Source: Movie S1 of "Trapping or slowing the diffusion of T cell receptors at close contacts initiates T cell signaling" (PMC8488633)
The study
The authors let T cells settle on supported lipid bilayers that mimic an antigen-presenting cell surface, attach Fab- or peptide/MHC-based adducts to the TCR, and test how these affect TCR movement, TCR position and signalling.

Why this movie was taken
It shows the TCR without any adduct, for comparison with adduct-bound receptors. Live Jurkat T cells express TCR tagged on its cytoplasmic side with HaloTag, sparsely labelled with JF549 so that single molecules can be followed. The bilayer carries Alexa 488-CD58, the ligand of CD2 on the T cell. Imaging is by TIRF at the cell/bilayer interface. Left panel: CD58; right panel: TCR. The yellow-green outline, repeated on both panels, marks thresholded zones of CD58 accumulation, which the authors treat as close contacts. Magenta circles mark TCR spots localised inside these zones in that frame; coloured lines are tracks (last 30 frames, arbitrary colours, only tracks longer than 20 frames). 200 frames at 33 Hz, about 6 s. Scale bar probably 2 µm, as in the companion movies.

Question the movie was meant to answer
How do individual TCRs without an adduct move at the interface, inside and outside the CD58 zones?

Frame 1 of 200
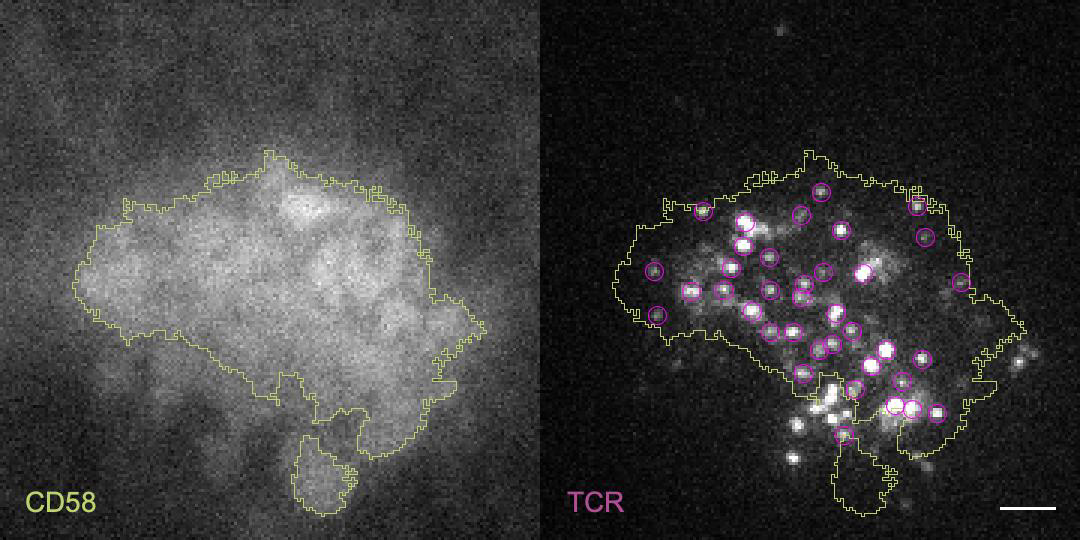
A Jurkat T cell is pressing onto a bilayer that stands in for an antigen-presenting cell, and it has already built a broad adhesive contact. CD2 on the T cell binds mobile CD58 and holds it at the interface, so CD58 is enriched, unevenly, across one large zone and a small satellite. From other work, the CD2-CD58 pair spans roughly 13-15 nm, about the length of TCR-peptide/MHC. Contacts this tight tend to exclude the bulky phosphatase CD45, which favours phosphorylation of any TCR that stays there.

The TCR here carries no adduct, so its small extracellular domain should fit within the gap. The experiment asks whether it moves freely through these zones, as a baseline for receptors made taller by adducts.

Many TCRs already lie inside the main CD58 zone, so the contact is accessible to them, but they are not confined to it: a bright group sits in the notch beside the satellite. Dim spots are probably single receptors. The brightest may be several labelled TCRs together, and the hazy patches may be TCR in vesicles just beneath the membrane, since the cytoplasmic tag also labels internal pools. One frame cannot yet show mobility, or whether receptors cross the boundary.

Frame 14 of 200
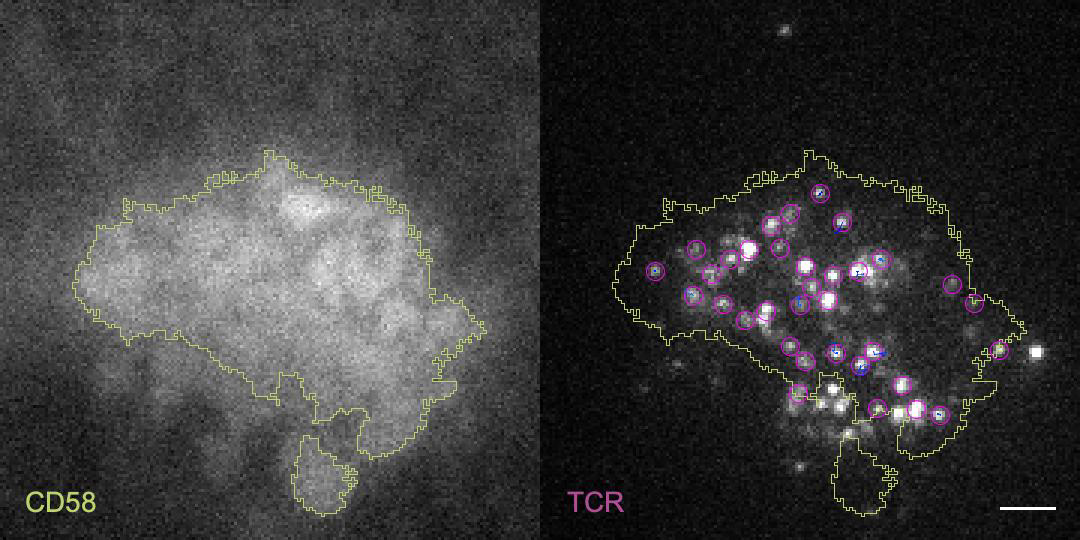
The TCRs are already moving: over about 0.4 s they shift about within a contact that CD2 and CD58 hold together, and their mobility is mixed. The CD58 picture is one image repeated through this interval, so whether the adhesion itself moves cannot be judged; the receptors move relative to one another, so bulk drift of the contact does not explain it. Receptors near the far edges of the main zone, and one beside the lower lobe, hardly leave their places, while many in the middle rearrange within a few frames. The first tracks are short and folded back on themselves, spanning a few tenths of a micrometre at most, as expected for slow membrane diffusion or local trapping. Only long-lived tracks are drawn, which favours slow, easily linked molecules.

The notch group reshuffles fastest, merging and separating between frames; crowded diffusing receptors or moving vesicles could both do this. Outside the zone, bright spots come and go, possibly as membrane or vesicles enter and leave TIRF range. TCRs are not concentrated in the densest CD58 patch, so CD58 density alone does not set their position. No boundary crossing can be followed confidently yet.

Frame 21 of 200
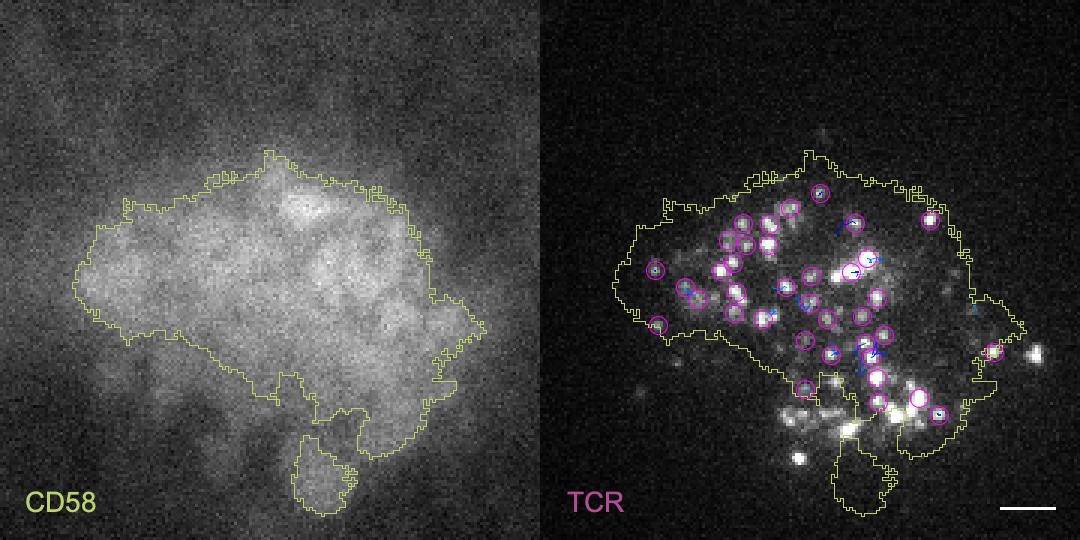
The TCRs keep redistributing over this roughly 0.2 s, and the split in mobility persists. Receptors at the far tip, near the upper margin and in the lower lobe stay put, probably held by local membrane or cortical actin constraints. By contrast, a receptor in the upper contact shifts about 0.4-0.5 µm (if the bar is 2 µm), mostly in one short burst. That suits diffusion with pauses better than steady transport.

A TCR spot also becomes visible near the upper margin on the sparse side and persists. It lies only about 0.3 µm from where a dim receptor was counted until a few frames earlier, so the same molecule may have brightened again after a dark spell; it could also have diffused in or come up from below. Near the opposite margin, receptors come and go, so not every edge receptor is trapped, as I implied earlier. Just outside the contact, beyond the notch, one spot brightens nearly in place, perhaps a vesicle or membrane patch nearing the bilayer.

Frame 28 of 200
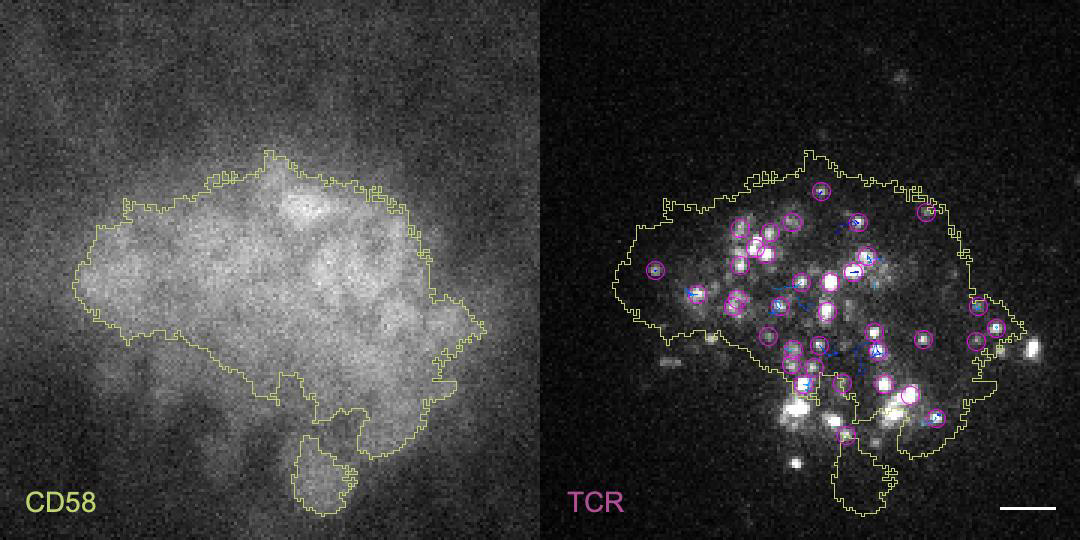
The TCRs continue to exchange neighbours, and pausing now looks common. The receptor that jumped across the upper contact has since stayed near its new position, as expected for diffusion interrupted by temporary trapping. The receptors at the far tip and upper margin, and a bright central pair, remain almost fixed. Next to that pair, two spots come together into one brighter spot that lasts several frames; this may be real clustering or simply two receptors closer than the optics can separate.

A dim TCR becomes visible in the sparse side of the contact, and others persist near the tip beside it, so these regions are accessible too. Another sits at the satellite's edge, but its arrival from the notch cannot be followed. The bright spot near the opposite upper margin fades almost in place, probably from photobleaching or retreat from the bilayer rather than lateral escape.

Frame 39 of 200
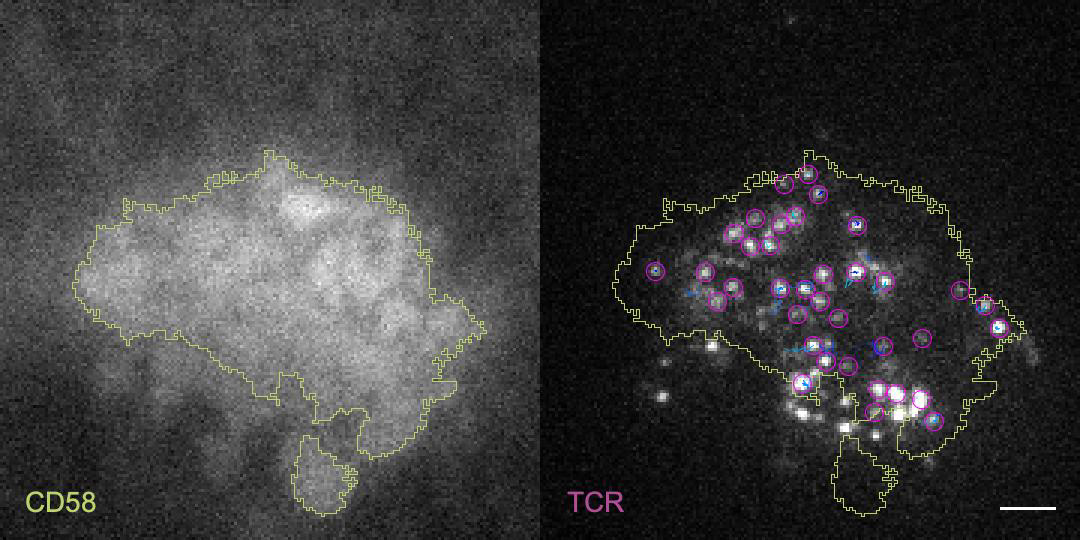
The TCRs keep moving by a mixture of pauses and short excursions over about 0.3 s. Just inside the notch, a tracked receptor shifts roughly 0.7 µm (if the bar is 2 µm) along the contact, mostly in the second half of the interval. A run this brief can arise by chance in diffusion, so it does not establish active transport. Receptors at both far tips, and the one that jumped earlier, remain almost in place.

In the notch, a bright TCR mass breaks up into smaller spots late in the interval. This favours a loose crowd of receptors or small vesicles over one rigid cluster. In the contact's centre, two bright spots also lose their stacked arrangement.

TCRs become visible at the upper apex and near the far margin, the latter persisting, though neither can be traced across the boundary. The bright spot beyond the tip fades abruptly, consistent with bleaching or retreat from the bilayer.

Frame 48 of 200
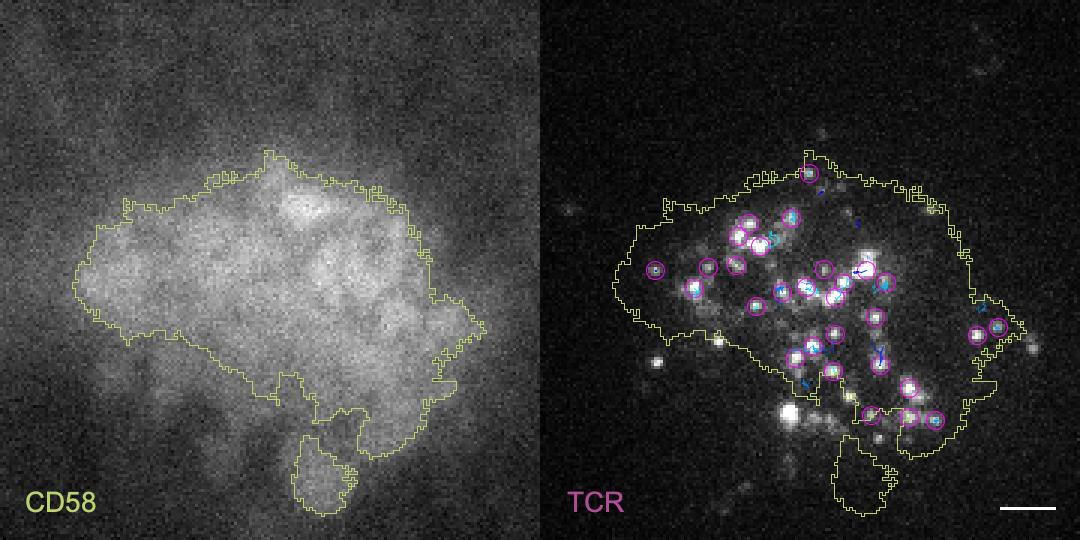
The TCRs spread out around the lower lobe and notch, where the dense group inside the contact breaks into separate spots, then thins to a few. Diffusion fits the spreading; bleaching or withdrawal of vesicles could explain the lost signal. Just outside, two bright spots give way to one compact spot, a merger or overlap, while a tracked receptor at the notch edge fades without a clear crossing.

Below the contact's centre, a tracked TCR site brightens, elongates and drifts about 0.6 µm (if the bar is 2 µm), probably because receptors overlap, so the track may mix molecules. The far-tip receptor stays fixed. A static receptor in the upper contact disappears in place, suggesting bleaching. Outside, an apparent shift is really one spot appearing beside another that then fades.

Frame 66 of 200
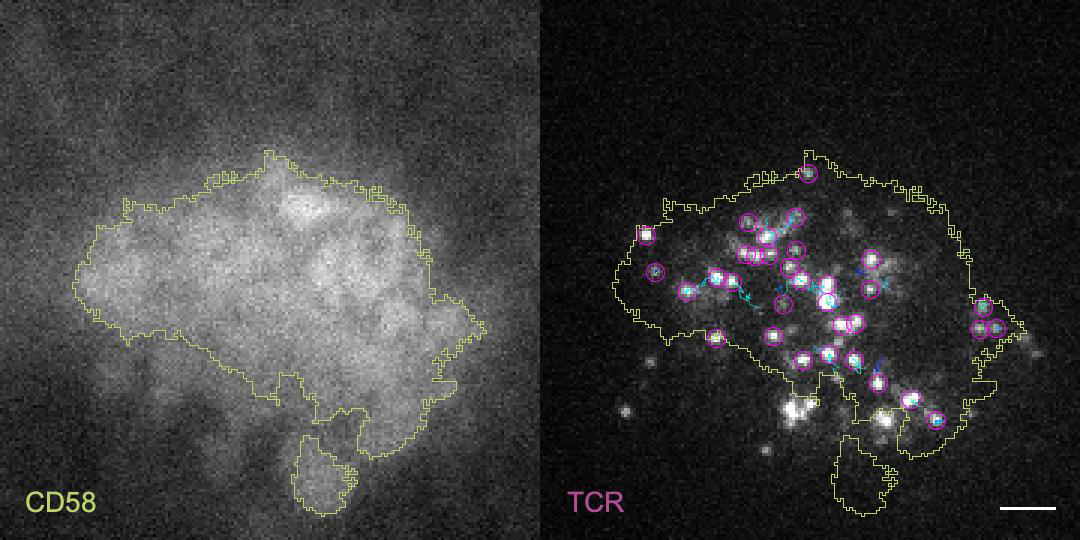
The TCRs at the notch behave as a loose assembly rather than a rigid cluster. Over about 0.5 s, the compact spot just outside the contact lengthens, splits into several spots, then partly regathers. Crowded diffusing receptors could do this, as could small TCR-bearing vesicles. Beside it, TCR signal gathers at the lower lobe's edge and then separates into spots on both sides of the outline. Exchange across the boundary is therefore plausible, but crowding hides which receptor goes where.

On the sparser side, a tracked TCR pauses, then moves about 0.6-0.7 µm (assuming the 2 µm bar) toward a nearly fixed neighbour, consistent with intermittent diffusion. The receptor at that tip stays put.

A TCR just outside the lower margin is now counted inside after barely moving, so this is not convincing entry. Another appears abruptly at the upper margin, origin unseen. Far outside, a stationary spot brightens and vanishes, perhaps a brief membrane touch or stray dye.

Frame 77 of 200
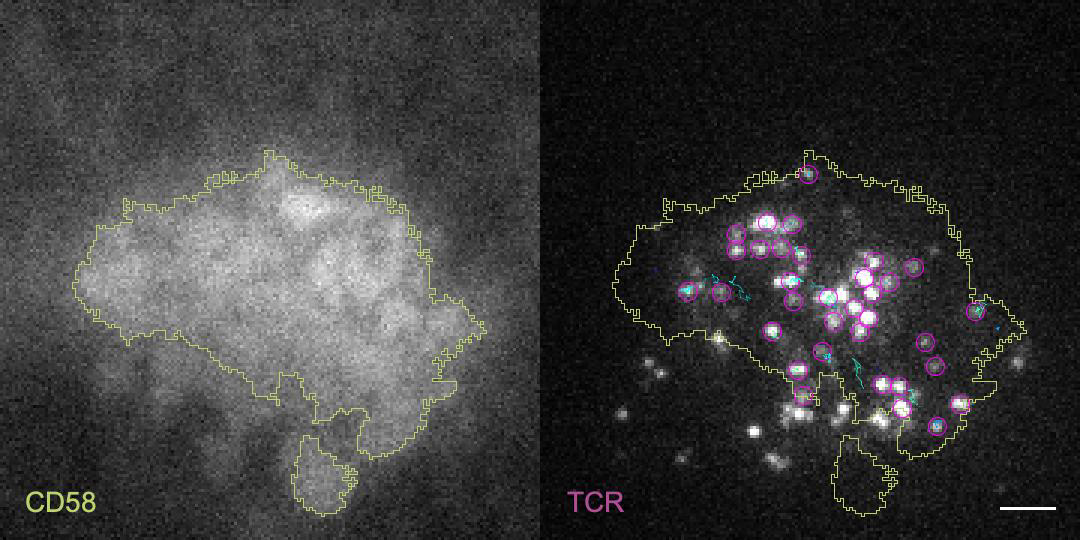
The TCRs crowd together in the contact's centre, so their density changes within a third of a second even though no adduct or CD58 binding site holds them there. Pairs and small groups give way, mostly late in the interval, to about ten closely spaced spots. Chance convergence of diffusing receptors, or TCR-bearing vesicles nearing the membrane, fits at least as well as signalling-driven clustering.

One tracked TCR shows how fast they can move: it travels about 1 µm (assuming the 2 µm bar) toward the lower lobe in roughly 0.15 s, then its track ends. Mislinking could inflate that. By contrast, both tips lose receptors that had stayed fixed. At the tip nearer the lower lobe, a long-fixed bright spot dims over about 0.2 s and vanishes within a frame of its fainter neighbour; near-simultaneous loss makes a membrane patch lifting off as likely as bleaching. At the opposite tip, the receptor in place since the first frame (2.2 s, jitter about 0.03 µm) disappears in one step, as a single bleaching or blinking label would.

Outside the notch, the large bright mass shrinks while a neighbouring spot brightens and persists, but transfer between them is not shown. The lower-margin TCR counted inside earlier is unmarked again without moving, so it never truly entered.

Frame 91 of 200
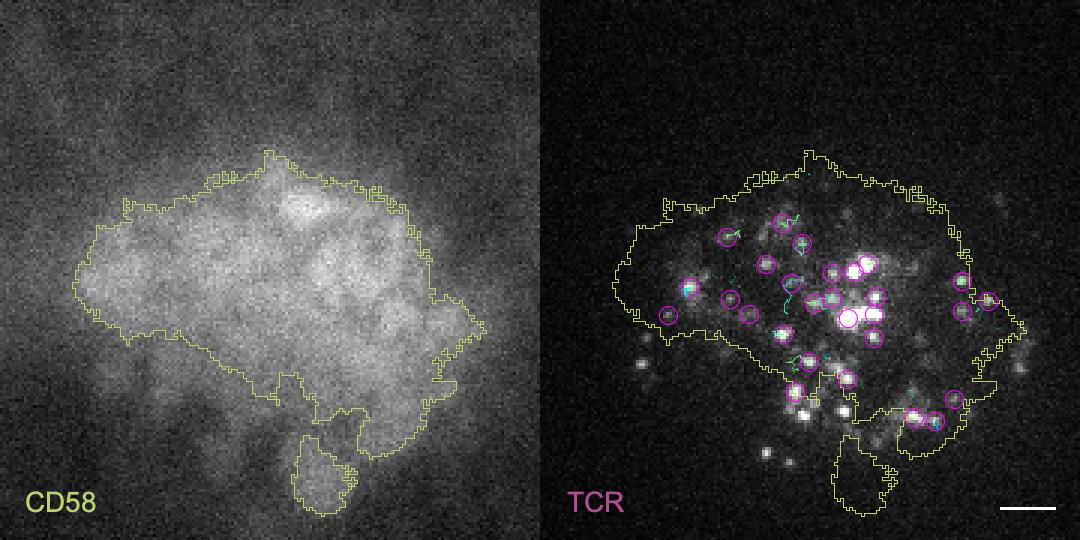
The central TCR crowd persists through this 0.4 s, thinning slightly and then condensing late into a few intense, touching spots. The rest of the interface thins out. Persistence with constant reshuffling makes brief chance convergence alone less likely than I suggested. A local pool of receptors, or vesicles beneath the membrane, fits better, since such intensity with sparse labelling probably means several labels overlap.

In the upper contact, a bright group loosens, partly regathers, then largely disappears late. Around the lower lobe and notch, bright masses shift and then fade. Losses this quick could reflect dispersal, retreat from TIRF range or bleaching.

Beside the central crowd, one tracked TCR moves roughly 0.6-1 µm (assuming the 2 µm bar), pauses and is lost, again fitting intermittent diffusion. Others barely move: one appears at the upper margin, holds its place and disappears, as does the long-static lower-margin spot. At the sparse tip, TCR signal vanishes and returns near the same site, so blinking or replacement is possible and disappearance need not mean bleaching. No boundary crossing is clear.

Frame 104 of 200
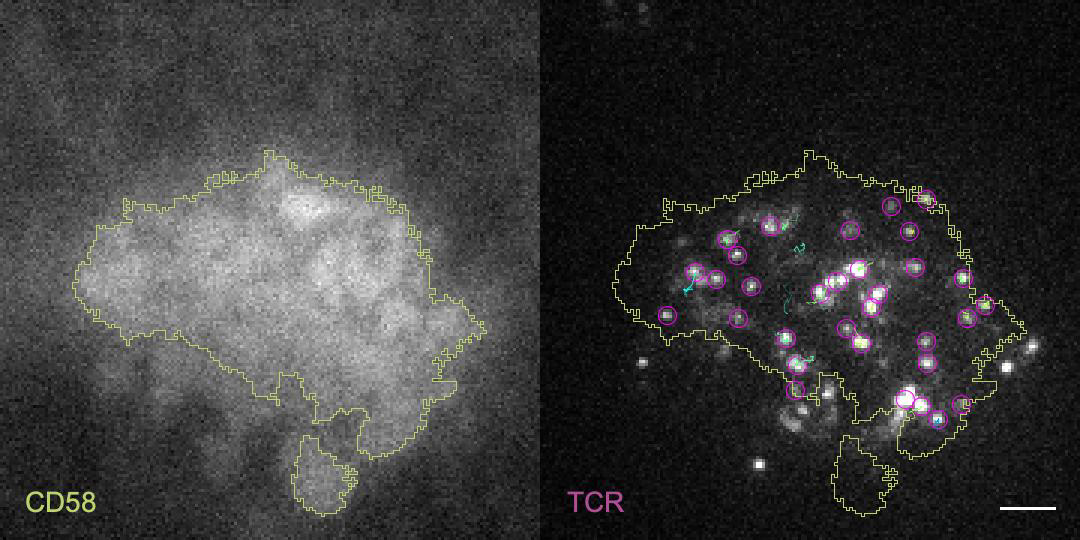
The central TCR pool opens up over this 0.4 s instead of tightening into a microcluster. Its fused bright spots separate within about 0.1 s, then form a short-lived open loop and end as a broken row with a few outliers. Such rapid rearrangement fits loosely confined receptors or shifting vesicles; the loop may be chance.

TCR signal meanwhile builds at the lower lobe's edge. A bright spot appears astride the outline and ends slightly farther inside, about 0.4 µm (assuming the 2 µm bar). This is the best candidate for entry so far, but overlapping neighbours could mimic it. The tracked receptor next to it stays fixed. The notch mass breaks into dim spots.

Several TCRs become visible in the sparse upper contact, and one recurs at the rim of the densest CD58 patch, so dense CD58 need not exclude them nearby. Well outside, neighbouring spots vanish nearly in place while one persists, suggesting bleaching, blinking or retreat from the bilayer.

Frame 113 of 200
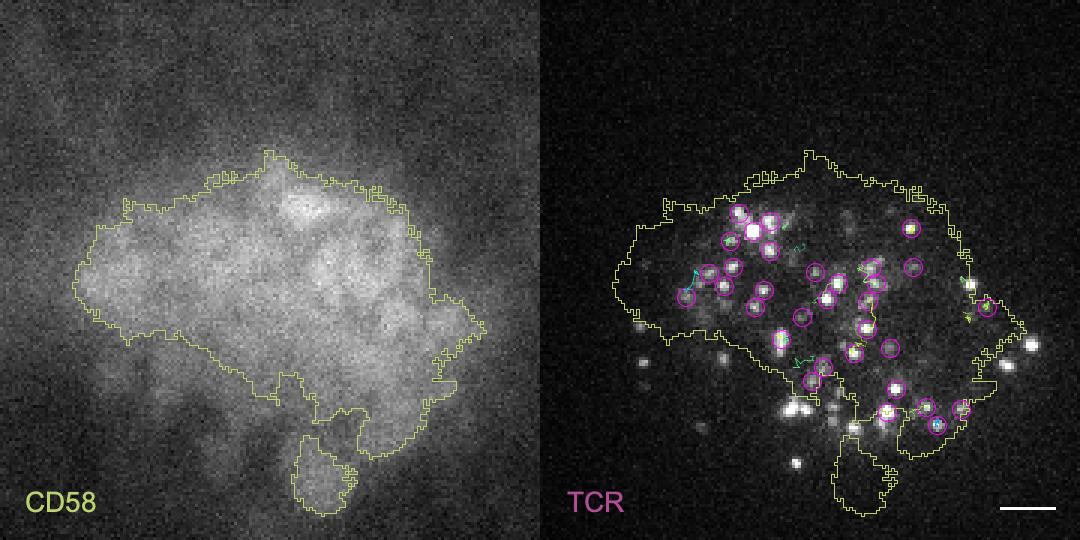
The TCR pools keep dissolving and reforming instead of maturing into stable clusters. Over roughly 0.3 s, the central pool thins into separate spots while another gathers in the upper contact, where bright groups have formed before, progressively becoming a tight, bright group. The two changes overlap in time, but no receptors can be followed from one pool to the other, so local regathering or vesicles nearing the membrane are equally possible. The return to a used site hints that something local favours it.

From the central pool, one tracked TCR moves about 0.8 µm (assuming the 2 µm bar) toward the lower margin in small, similarly directed steps. At over 2 µm/s this is much faster than synaptic actin flow in Jurkat cells (mean about 0.09 µm/s, PMC2912367), so diffusion, or perhaps a carried vesicle, fits better.

At the lower lobe, the bright mass spreads back across the outline and splits up, weakening the entry I suggested earlier. On the far margin, a TCR shifts only about 0.3 µm and flickers between counted and uncounted, so it straddles the edge without a clear exit. Outside, a spot fades and another appears about 1 µm away; identity is uncertain.

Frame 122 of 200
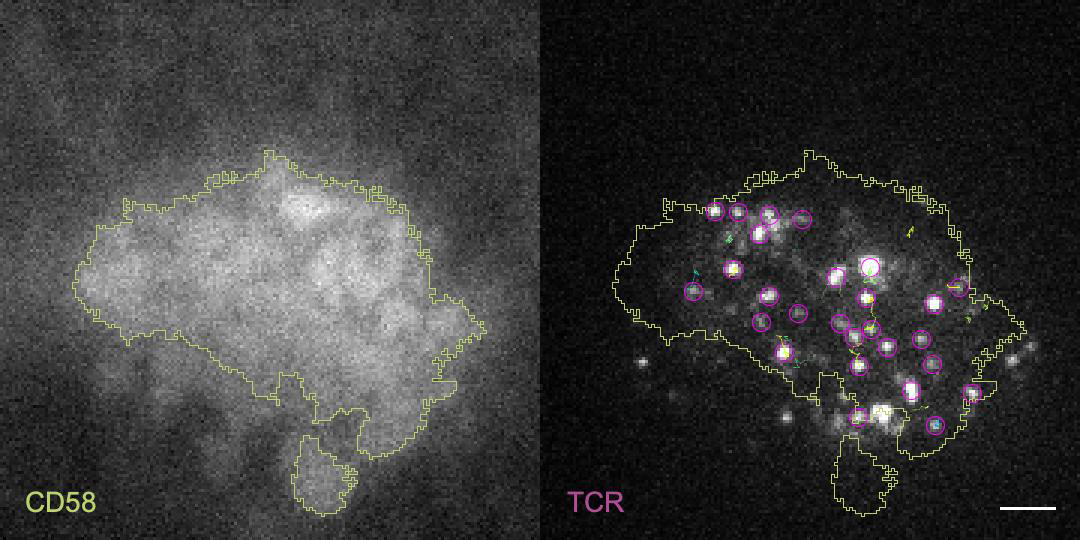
The TCRs pass through another round of local gathering and dispersal over about 0.3 s. The upper-contact group, bright and tight at first, loosens into a row of dimmer spots. Meanwhile, closely stacked TCR spots on the other side of the centre brighten and draw into one intense spot with a diffuse halo. Overlapping receptors could produce this, but so could a TCR-bearing vesicle nearing the membrane, and the halo slightly favours the vesicle. Earlier groups dissolved quickly, so it is too early to call this a stable microcluster.

In the notch, the bright mass breaks into a chain and signal then concentrates beside the lower lobe. Those sites lie over 2 µm apart (assuming the 2 µm bar), too far for typical TCR diffusion in this time, so different receptors or vesicles are likelier than one travelling group.

The lower-lobe receptor stays fixed, while a nearly static one near the far margin dims, then disappears, consistent with bleaching. A bright TCR appears abruptly nearby and persists, its origin unseen.

